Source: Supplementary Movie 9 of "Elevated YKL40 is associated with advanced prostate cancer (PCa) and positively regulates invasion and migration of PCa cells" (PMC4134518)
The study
The authors raise or lower YKL40 in the human prostate cancer lines LNCaP and C4-2B and test what this does to migration, invasion and growth in soft agar.

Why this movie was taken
It belongs to the LNCaP overexpression invasion assay, cited as Movies 9 and 10. Cells on a Matrigel-coated 96-well plate were scratched with a wound maker, then covered with a second Matrigel layer (1 mg/ml). From file order this is probably the control line stably expressing red fluorescent protein (RFP), with the YKL40-overexpressing line in the other movie; no label confirms this. Images are greyscale, 10x, from an Incucyte inside the incubator, every 2 h; no fluorescence colour is shown. Single panel: a light vertical strip lies between darker textured bands; the paper does not explain this shading, which may be a software overlay marking the original wound. The printed clock runs from day 0 to day 2 (48 h). A scale bar is present, but its value is not legible.

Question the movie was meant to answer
Do these cells enter the Matrigel-filled wound over two days, and if so how far and in what manner?

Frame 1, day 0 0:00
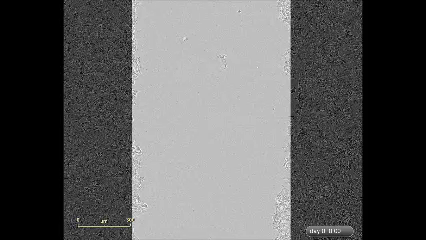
The system is two facing sheets of LNCaP prostate cancer cells separated by a scratch, with Matrigel beneath them and a second layer of it filling the gap. Matrigel is a laminin- and collagen IV-rich basement membrane gel, so a cell entering the wound must extend protrusions, grip the matrix through integrins, and squeeze through or digest it with proteases. In other work LNCaP cells are weakly adherent, slow and poorly invasive, which makes them a useful background for asking whether secreted YKL40 adds invasive ability. This is probably the RFP control, so it should show what the cells do without added YKL40.

At time zero the sheets look dense and continuous on both sides, their crowded cells giving a fine texture right up to the wound, while the gap is smooth and almost cell-free. A small cluster and a few specks inside it are probably cells or debris left by the scratch. The wound margin is already ragged: patches of cells extend past the straight shading boundary on both sides, most deeply at the lower right. Since the clock has just started, these reflect uneven scratching rather than invasion, and later advance must be measured from them. Individual cell shapes and protrusions cannot be resolved at this scale.

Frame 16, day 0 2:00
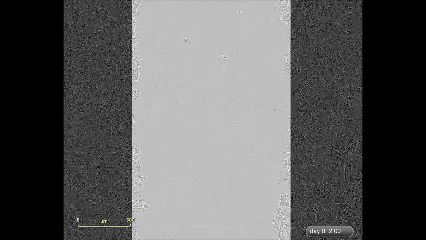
Over the first two hours the edge cells are only beginning to spread into the gap, and the sheets have not advanced as fronts. The clearest new growth is on the lower right margin, where a small tuft now reaches into the Matrigel from a stretch that was almost bare; the middle of the right margin gains a little. The specks in the gap have all shifted slightly toward the right sheet, so the field moved. That shift accounts for the apparent filling of the left margin, but it runs against the new growth on the right, which is therefore real.

So small and early a change fits edge cells, freed from neighbours on one side, extending actin-driven protrusions and gripping the matrix through integrins. It is too quick for growth to contribute much.

The stray cluster looks crisper, as two compact clumps, but both were there at the start and keep their spacing. A change of focus is enough to explain that, so nothing yet shows whether they are living cells or debris. The centre of the wound remains uninvaded.

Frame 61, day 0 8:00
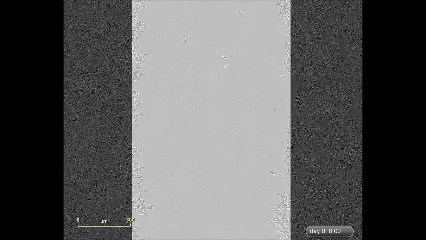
The edge cells have moved from spreading to probing the Matrigel with thin, pointed processes. By 8 h these spikes fringe much of the left margin, including stretches that were nearly bare at 2 h, while the dense sheet behind them has gained little. The specks in the gap stayed put, so field drift does not explain the growth, and refocusing is now a weaker explanation for the earlier fringe.

On the lower right, the small tuft gave way by 4 h to a compact body lying clear of the margin, roughly a tenth of the wound width out, with only a faint link behind it. At 6 h this body was drawn out into a long, thin process reaching back to the margin, and by 8 h it had shortened into an elongated body, separate again. Its leading tip held its place from 6 to 8 h, so this is probably a single cell that moved out early, kept its front anchored through integrins and pulled in its rear by actomyosin contraction. A broken protrusion is also possible. Whether proteases cleared its path cannot be seen.

The two stray clumps have barely moved, and the wound centre is still empty. Invasion so far is local and spiky, without a coherent advancing front.

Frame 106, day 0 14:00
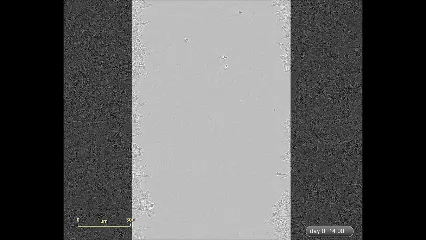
The edge cells on the left margin are gaining ground, while the one that got furthest on the lower right has given way. That detached cell rounded up by 10 h, then stretched again by 12 h, sending a tail back toward the sheet as a thin process from the margin reached toward it. By 14 h its leading tip had let go and the body had drawn back close to the margin, where two slender, side-by-side strands now lie. The specks in the gap held still, so this is real movement. The earlier reading of a firmly anchored front therefore held only for a while.

Contact with the neighbour may have pulled it back: LNCaP cells express more E-cadherin than the more migratory PC3 line [PMC3568020], and actomyosin tension could act through such a junction. Weak grip on the gel, or simple retraction, would look similar.

The left fringe is about a third deeper than at 8 h. Its upper part has filled in, the once bare middle stretch now carries several processes with cell texture behind them, and the lower left cluster reaches further. The right margin gains much less. The two stray clumps remain in place, and the wound centre is uninvaded.

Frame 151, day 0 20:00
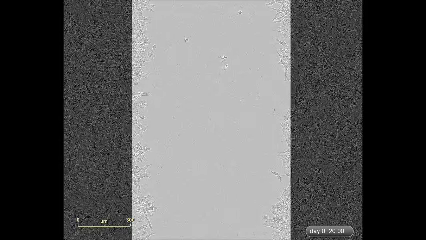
The edge cells are now turning probing into modest ground gained, with cell bodies following where thin processes went first. At the upper left, a slender spike reached into the Matrigel by 16 h and persisted at 18 h. By 20 h the fringe behind it had thickened and a small body, perhaps a detaching cell, sat near its former tip. Such a sequence fits a protrusion that grips the gel and lets actomyosin pull the cell forward. Not every spike succeeds: those midway along the left margin lengthened by 16 h and had shortened by 18 h, before another process emerged.

The lower right cell, having drawn back, compacted and then stretched obliquely into the gap again, so its retreat was a reversal rather than failure.

The upper right fringe and lower right cluster also advanced. Division behind the edge could now add some pressure, though none is resolvable. The two stray clumps stayed put, and most of the wound remains empty.

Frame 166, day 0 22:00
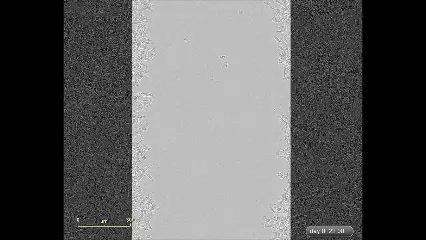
The edge cells are gaining ground at several separate points on both margins, still as small tufts rather than a joined front. Midway down the left margin, where a lone spike stood at 20 h, a broader tuft now reaches slightly deeper, as expected if cell bodies or neighbours follow a gripping protrusion. Well below it, near the lower left cluster, long, thin processes cross one another, so probing continues. The right margin's middle tufts have also thickened and lengthened. Several faint specks in the gap faded, suggesting a small focus shift that could sharpen the fringe, but not easily create the new reach.

The small body at the upper left no longer stands apart from the thickened fringe, so it had probably not detached for good: it rejoined, or its neighbours caught up.

The lower right cell has shortened again into a compact body nearer the margin. Its repeated stretching and recoil suggest weak or short-lived grip on the gel, although tension from neighbours remains possible. The clumps and open centre are unchanged.

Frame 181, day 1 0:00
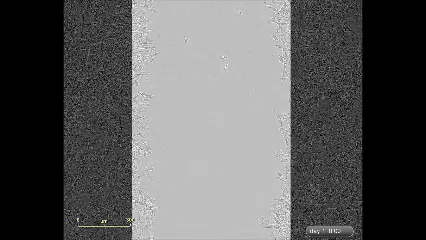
The edge cells are widening their footholds more than pushing deeper, and on the right margin they are also filling the ground between tufts. The upper of the middle right tufts reaches slightly further into the Matrigel, while the one below has broadened without gaining reach. Thin, elongated profiles now run along the margin near the upper tuft, probably cells stretching sideways beside neighbours, where contact may offer easier grip than open gel.

The lower right cell remains compact but sits marginally further out, with a thin link slanting back toward the sheet and more cell material behind it. Its latest recoil has therefore not carried it back into the sheet, and the link may tether it to its neighbours.

On the left, the crossed processes have rearranged into a forked one, so protrusions are still turning over. Both lower clusters extend slightly further. Specks look somewhat sharper, so focus may exaggerate fine detail. After 24 h, the centre remains uninvaded and the two stray clumps have not migrated.

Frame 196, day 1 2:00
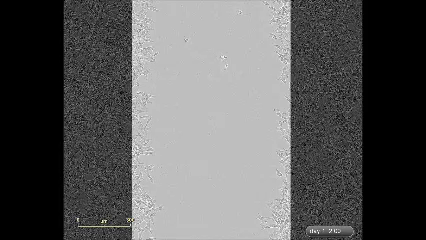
The edge cells keep remodelling their footholds, with small gains at a few points and little net advance elsewhere. In the upper left fringe, the fine parallel processes have given way to a broader, rounded tuft with almost the same reach. This fits short-lived protrusions being withdrawn or replaced as cell bodies fill in behind them. The midway left tuft has likewise filled out without going deeper, and the forked process below it has been replaced by several separate ones.

Clearer progress comes at the lower right cluster, where a branched process now reaches outward into the gel, and at the upper of the middle right tufts, whose tip has extended to a speck that previously lay just beyond it. The sideways-stretched profiles nearby have become a more irregular fringe, so that alignment was temporary.

The lower right cell has changed from compact to slender and oblique, its tip still close to the margin: another stretch without escape. The two stray clumps and empty centre still argue against long-range single-cell invasion.

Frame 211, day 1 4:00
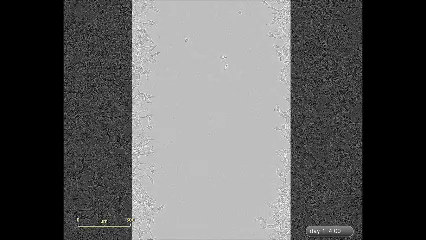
The edge cells are pushing slightly further into the Matrigel at several separate points, while elsewhere they re-aim protrusions without net gain. On the right, the upper fringe and the lower of the two middle tufts reach a little deeper. The lower right cluster's branched process has become hooked, with its tip just further out, and a slender process at the lower left cluster has also lengthened.

In the upper left fringe, the elongated profile at the tip holds its position as straight, thin processes appear beside it. This suggests that a cell can keep a foothold while neighbours probe afresh, so the rounded form seen at 2 h was only a pause. Further down, the separate processes have given way to an arching strand that bends along the margin toward a small body, perhaps a cell favouring contact with neighbours over open gel.

The lower right cell can no longer be cleanly separated from the fringe, so it has probably rejoined it. The stray clumps and wound centre are unchanged.

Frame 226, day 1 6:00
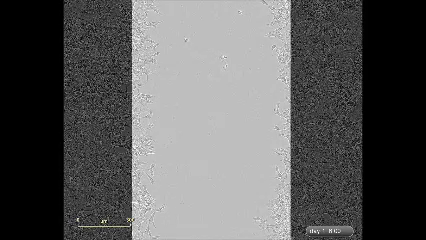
The edge cells are exchanging protrusions and gaining ground together: both margins fill in this interval by more than in most two-hour steps. In the upper left fringe, the straight processes have given way to a compact, branched tuft of similar reach. The elongated profile at its tip stays in place, so that foothold has now outlasted several rounds of neighbouring probes. Midway down, the arching strand has gone, leaving two small, separate profiles near where its ends lay. The link was probably a thin process that retracted or broke, so any preference for contact with neighbours was brief.

Elsewhere the tuft below sends a straight process outward, the upper right fringe and a right tuft below the middle pair reach slightly further, and the lower right cluster's hook has become a fuller, branched tuft with its tip slightly further out. That last change fits cell material following a successful protrusion.

At the very bottom of the left margin, a branched process has been drawn out from the fringe, and a small elongated body lies at its end, just beyond the fringe. It could be an edge cell starting to leave its neighbours. The stray clumps have not migrated, and after 30 h the centre remains uninvaded.

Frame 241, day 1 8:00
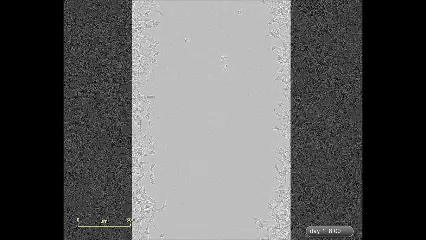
The edge cells are still trading protrusions, and some ground is given back as other ground is gained. Midway down the left margin, the broad tuft has thinned to one straight process or stretched cell pointing into the Matrigel with almost the same reach, so its neighbours probably withdrew while one grip held. Just below, the gap around the two small profiles has filled with cell material, and the next tuft's straight process has shortened into a blunt end. Further down, the slanting link to the sheet has gone, leaving slender profiles lying along the margin, perhaps cells only loosely tied to their neighbours.

On the right, the upper middle tuft has drawn back from the speck its tip had reached, so that advance was temporary, whereas the tuft below the middle pair has thickened. New reach appears in the upper left fringe, as a slender process.

At the bottom left, the small body that lay at the end of a branched process at 30 h now sits clear of the fringe, and the process that led to it has largely gone. It has probably detached from the edge cells, although it lies so near the limit of the field that entry from outside cannot be excluded. The centre remains uninvaded.

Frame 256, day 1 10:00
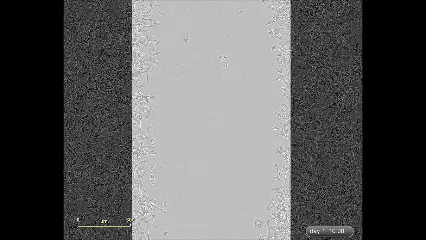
The edge cells are still swapping protrusions, and the sheet may also be mending itself behind the margin. Of two small, apparently cell-free holes just inside the left sheet at 32 h, the lower has largely filled with cell texture, while the upper has narrowed only a little. The cells are therefore probably motile behind the edge too, and spreading beside neighbours may be easier than entering open Matrigel; division could also help fill such holes.

At the wound edge, the lone straight process midway down the left has become a branched tuft of similar reach, so that foothold was kept. Just below, the recently filled ground has opened into a bare pocket bordered by a curved process, so that gain was temporary. On the right, the upper middle tuft again reaches its speck, while the lower right cluster has become rounder and more compact without going deeper.

The small body at the bottom left has taken a clear step further into the gel, about half its own length, making a motile single cell more likely, though passive drift remains possible. The centre remains uninvaded.

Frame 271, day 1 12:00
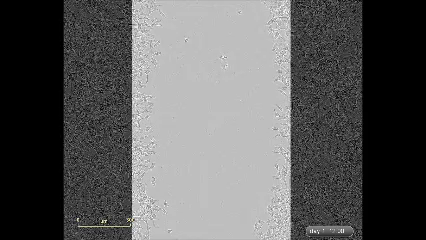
The edge cells mostly hold their reach and reshape their protrusions, while the single body at the bottom left keeps moving outward. That body has taken another short step into the Matrigel in the same general direction, while the stray clumps and specks higher in the gap held still. This makes whole-field drift unlikely and strengthens the case for a slowly motile single cell, probably one that left the edge, though local drift is still possible.

On the right, the middle tufts have split into separate straight processes and small compact bodies, with their tips almost where they were. Cells there are probably remaking their grip on the gel without gaining net traction. On the left, the slender profile lying along the lower margin has shortened into a compact body, and the curved process bordering the bare pocket has given way to another; both fit contraction or retraction. The lower right cluster extends only marginally. After 36 h, the wound centre remains uninvaded.

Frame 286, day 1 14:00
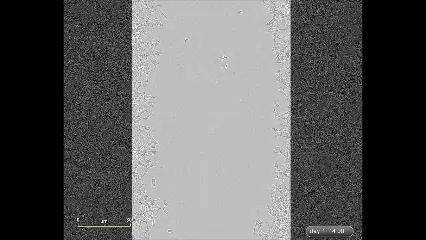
The edge cells are consolidating ground they already hold, mostly filling in behind their protrusions with little deeper entry into the Matrigel. Above the midway left tuft, a long process that lay along the margin has gone, and the space it bordered now has cell texture. Its cell probably contracted or was joined by neighbours. The midway tuft is denser but reaches no further, and only a slanting process below it and the next tuft down gain slightly. A small rounded space has opened just inside the lower left fringe, so cells are still rearranging there.

On the right, the margin between the upper fringe and middle tufts has filled in. The compact lower right cluster has loosened into separate processes with almost unchanged reach, probably cells relaxing and probing again.

The single body at the bottom left has not stepped further, so its outward movement is intermittent at best, and the case for sustained migration weakens. The stray clumps and uninvaded centre are unchanged.

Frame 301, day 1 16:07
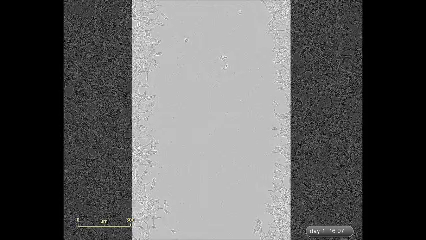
The single body at the bottom left has resumed its outward movement, taking a clear step into the Matrigel while the stray clumps and specks stayed put. The stillness at 14 h now looks like a pause, so a slow, stop-and-go migrating cell is again the likeliest reading, though local drift remains possible.

The edge cells otherwise trade protrusions with little net gain. Above the midway left tuft, a long, thin process again lies along the margin, so the filling-in there was partly temporary. Further down, the small rounded space inside the fringe has filled with cell texture, while a small cell-free patch has opened deeper in the left sheet. Such exchange fits cells pulling on and slipping past loosely attached neighbours.

The lower right cluster has compacted and stands more clearly apart from the sheet at almost unchanged reach, probably through contraction around a retained foothold. The tufts above mostly hold, and after 40 h the centre remains uninvaded.

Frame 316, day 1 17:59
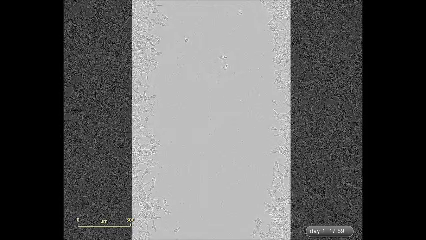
The single cell at the bottom left keeps migrating, taking a second consecutive step of similar size outward while the stray clumps and specks hold still. Repeated steps in one general direction make local drift less likely.

The edge cells are mostly reworking ground they hold. In the upper left fringe, a compact elongated body at the tip has given way to a thin, forked process of similar reach, as if the cell had spread again without losing its foothold. Below it, the long process lying along the margin has shortened to a stub, probably by retraction. The lower left cluster gains slightly.

On the right, a thin process newly slants outward in the sparse stretch between tufts. The lower right cluster has loosened again into separate profiles with almost unchanged reach, so its compaction was temporary and did not pull it deeper. After nearly 42 h, the centre remains uninvaded.

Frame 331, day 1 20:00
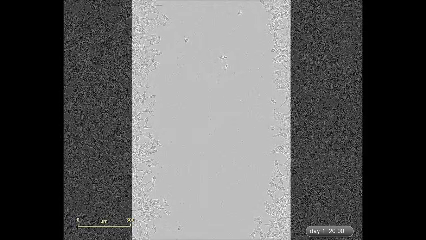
The single cell at the bottom left is still creeping outward, but by a smaller step, and it has drawn from an elongated profile into a compact one. This fits a cell pulling in its body by actomyosin contraction before it extends again. The direction matches its earlier steps, while the stray clumps stayed put.

On the right, the newly slanting process and its curved link to the sheet have gone. An upright profile and added cell texture lie there now, so that protrusion was either retracted or followed by cell material. The small body just above has edged further into the Matrigel. Between the lowest tuft and the lower right cluster, cells that ran along the margin now fan out obliquely and reach slightly deeper, probably by turning their protrusions toward the gel. The cluster itself keeps its reach.

The left margin mainly reshapes its processes without clear net gain. After 44 h, the centre remains uninvaded.

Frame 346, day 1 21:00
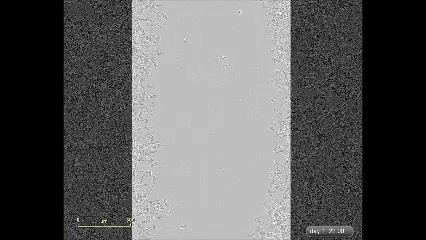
The single cell at the bottom left has taken its clearest recent step into the Matrigel by 22 h on the printed clock, and its compact body has stretched out again. Stray clumps and specks hold still, so this strengthens the reading of a cell that contracts, then extends. Its shorter step at 20 h was a slowing within that cycle, not a stop or a loss of motility.

The edge cells mostly fill in between footholds. Midway down the left margin, the ground beneath a tuft of unchanged reach now holds more cell material and a small body, while a thin process further down has gone. Near the lower left cluster, slender profiles now border a rounded bare pocket, as if cells there were stretching around it.

On the right, the sparse stretch below the small body has also filled, probably as cells spread or followed earlier probes; division may contribute. The lower right cluster, which held its reach for about ten hours up to 40 h, has since edged outward along its lowest part by about 3% of the wound width. The centre remains uninvaded after 46 h.

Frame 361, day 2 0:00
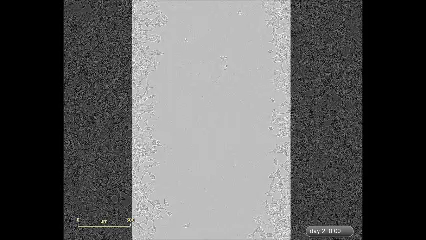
The single cell at the bottom left takes another step into the Matrigel, while the stray clumps and larger specks hold still. It has moved in seven of the eight two-hour intervals since 32 h, averaging about 1% of the wound width per hour, which strengthens the case for active migration. It probably came from the edge, though entry from outside the field remains possible.

The edge cells still probe from footholds they already hold. On the right, the lowest tuft has put out a thin, pointed process. The small body below the upper fringe hardly moves in this interval, but it now stands clear of the fringe after creeping slowly outward since 38 h, so it may be a second cell working loose. On the left, the profiles bordering the rounded pocket have rearranged, so it is no longer neatly enclosed, while the tufts keep their reach.

After 48 h, these cells have entered the wound only at its margins, mostly as attached tufts that extend, recoil and fill in, with one clear migrating single cell. Short-lived grip on the gel and tension from neighbours probably limit them. If this is the RFP control, it sets a low baseline; YKL40's effect needs the paired movie.

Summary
Two facing sheets of prostate cancer cells, probably RFP control LNCaP, lie in Matrigel across a scratch. To enter the gel, edge cells must extend protrusions, grip the matrix and pull their bodies forward, possibly with proteases, which cannot be seen here. At 2 h only the right margin had clearly begun to spread, and by 8 h thin processes fringed left stretches that were nearly bare at the start. Cell bodies then filled in behind some processes. A lower right cell left the margin by 4 h, stretched and recoiled repeatedly, and rejoined the fringe by about 28 h. Tufts swapped protrusions, kept some footholds, lost others and filled the ground between them. Each two-hour gain was small but most added up: the left margin advanced faster on day 0 than on day 1, while the right kept a similar pace. One body, in contact with the bottom left fringe at 30 h and free at 32 h, crept outward to 48 h. The centre stayed open.

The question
Partly. The cells do enter, but shallowly. The fringe's average reach grew from about 3–5% of the wound width on each side at the start to about 12% (left) and 8% (right) at 22 h, and 17% and 13% at 48 h, so about 70% stays open. The manner is ragged, attached tufts that extend, recoil and fill in, with no smooth front. One single cell ends about a third of the way across, having covered about a sixth of the width between 32 and 48 h. Distances in micrometres are uncertain because the scale is unreadable, and division may add to the advance. In the companion movie the right margin, the side free of stray cell islands, advances about twice as far. That fits this being the control, but neither movie is labelled and a single pair of wounds cannot establish YKL40's effect.

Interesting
First, the bottom left body outpaces its neighbours at about 1% of the wound width per hour, stopping only at 36–38 h. It may belong to a rarer, more invasive state. I am fairly confident that it migrates, and less so that it came from the edge, because it first appears at the limit of the field. Sparse labelling, tracking, and isolating and retesting such cells would show whether the trait persists.

Second, the two stray clumps did not move in 48 h, although they lay in the same gap. They may need neighbours, may be dying or unable to grip the gel, or may be debris; their changes in look follow focus, so nothing shows that they live. A viability dye and plating of single cells and clumps in Matrigel would test this.

Third, the lower right cell's recoil could reflect pulling by neighbours or weak matrix grip. LNCaP cells bind collagen I more weakly than PC3 cells [PMC3589411], so weak grip is plausible, but I cannot decide between them. Labelling E-cadherin and F-actin, blocking E-cadherin or β1 integrin, and cutting the link with a laser would separate these.

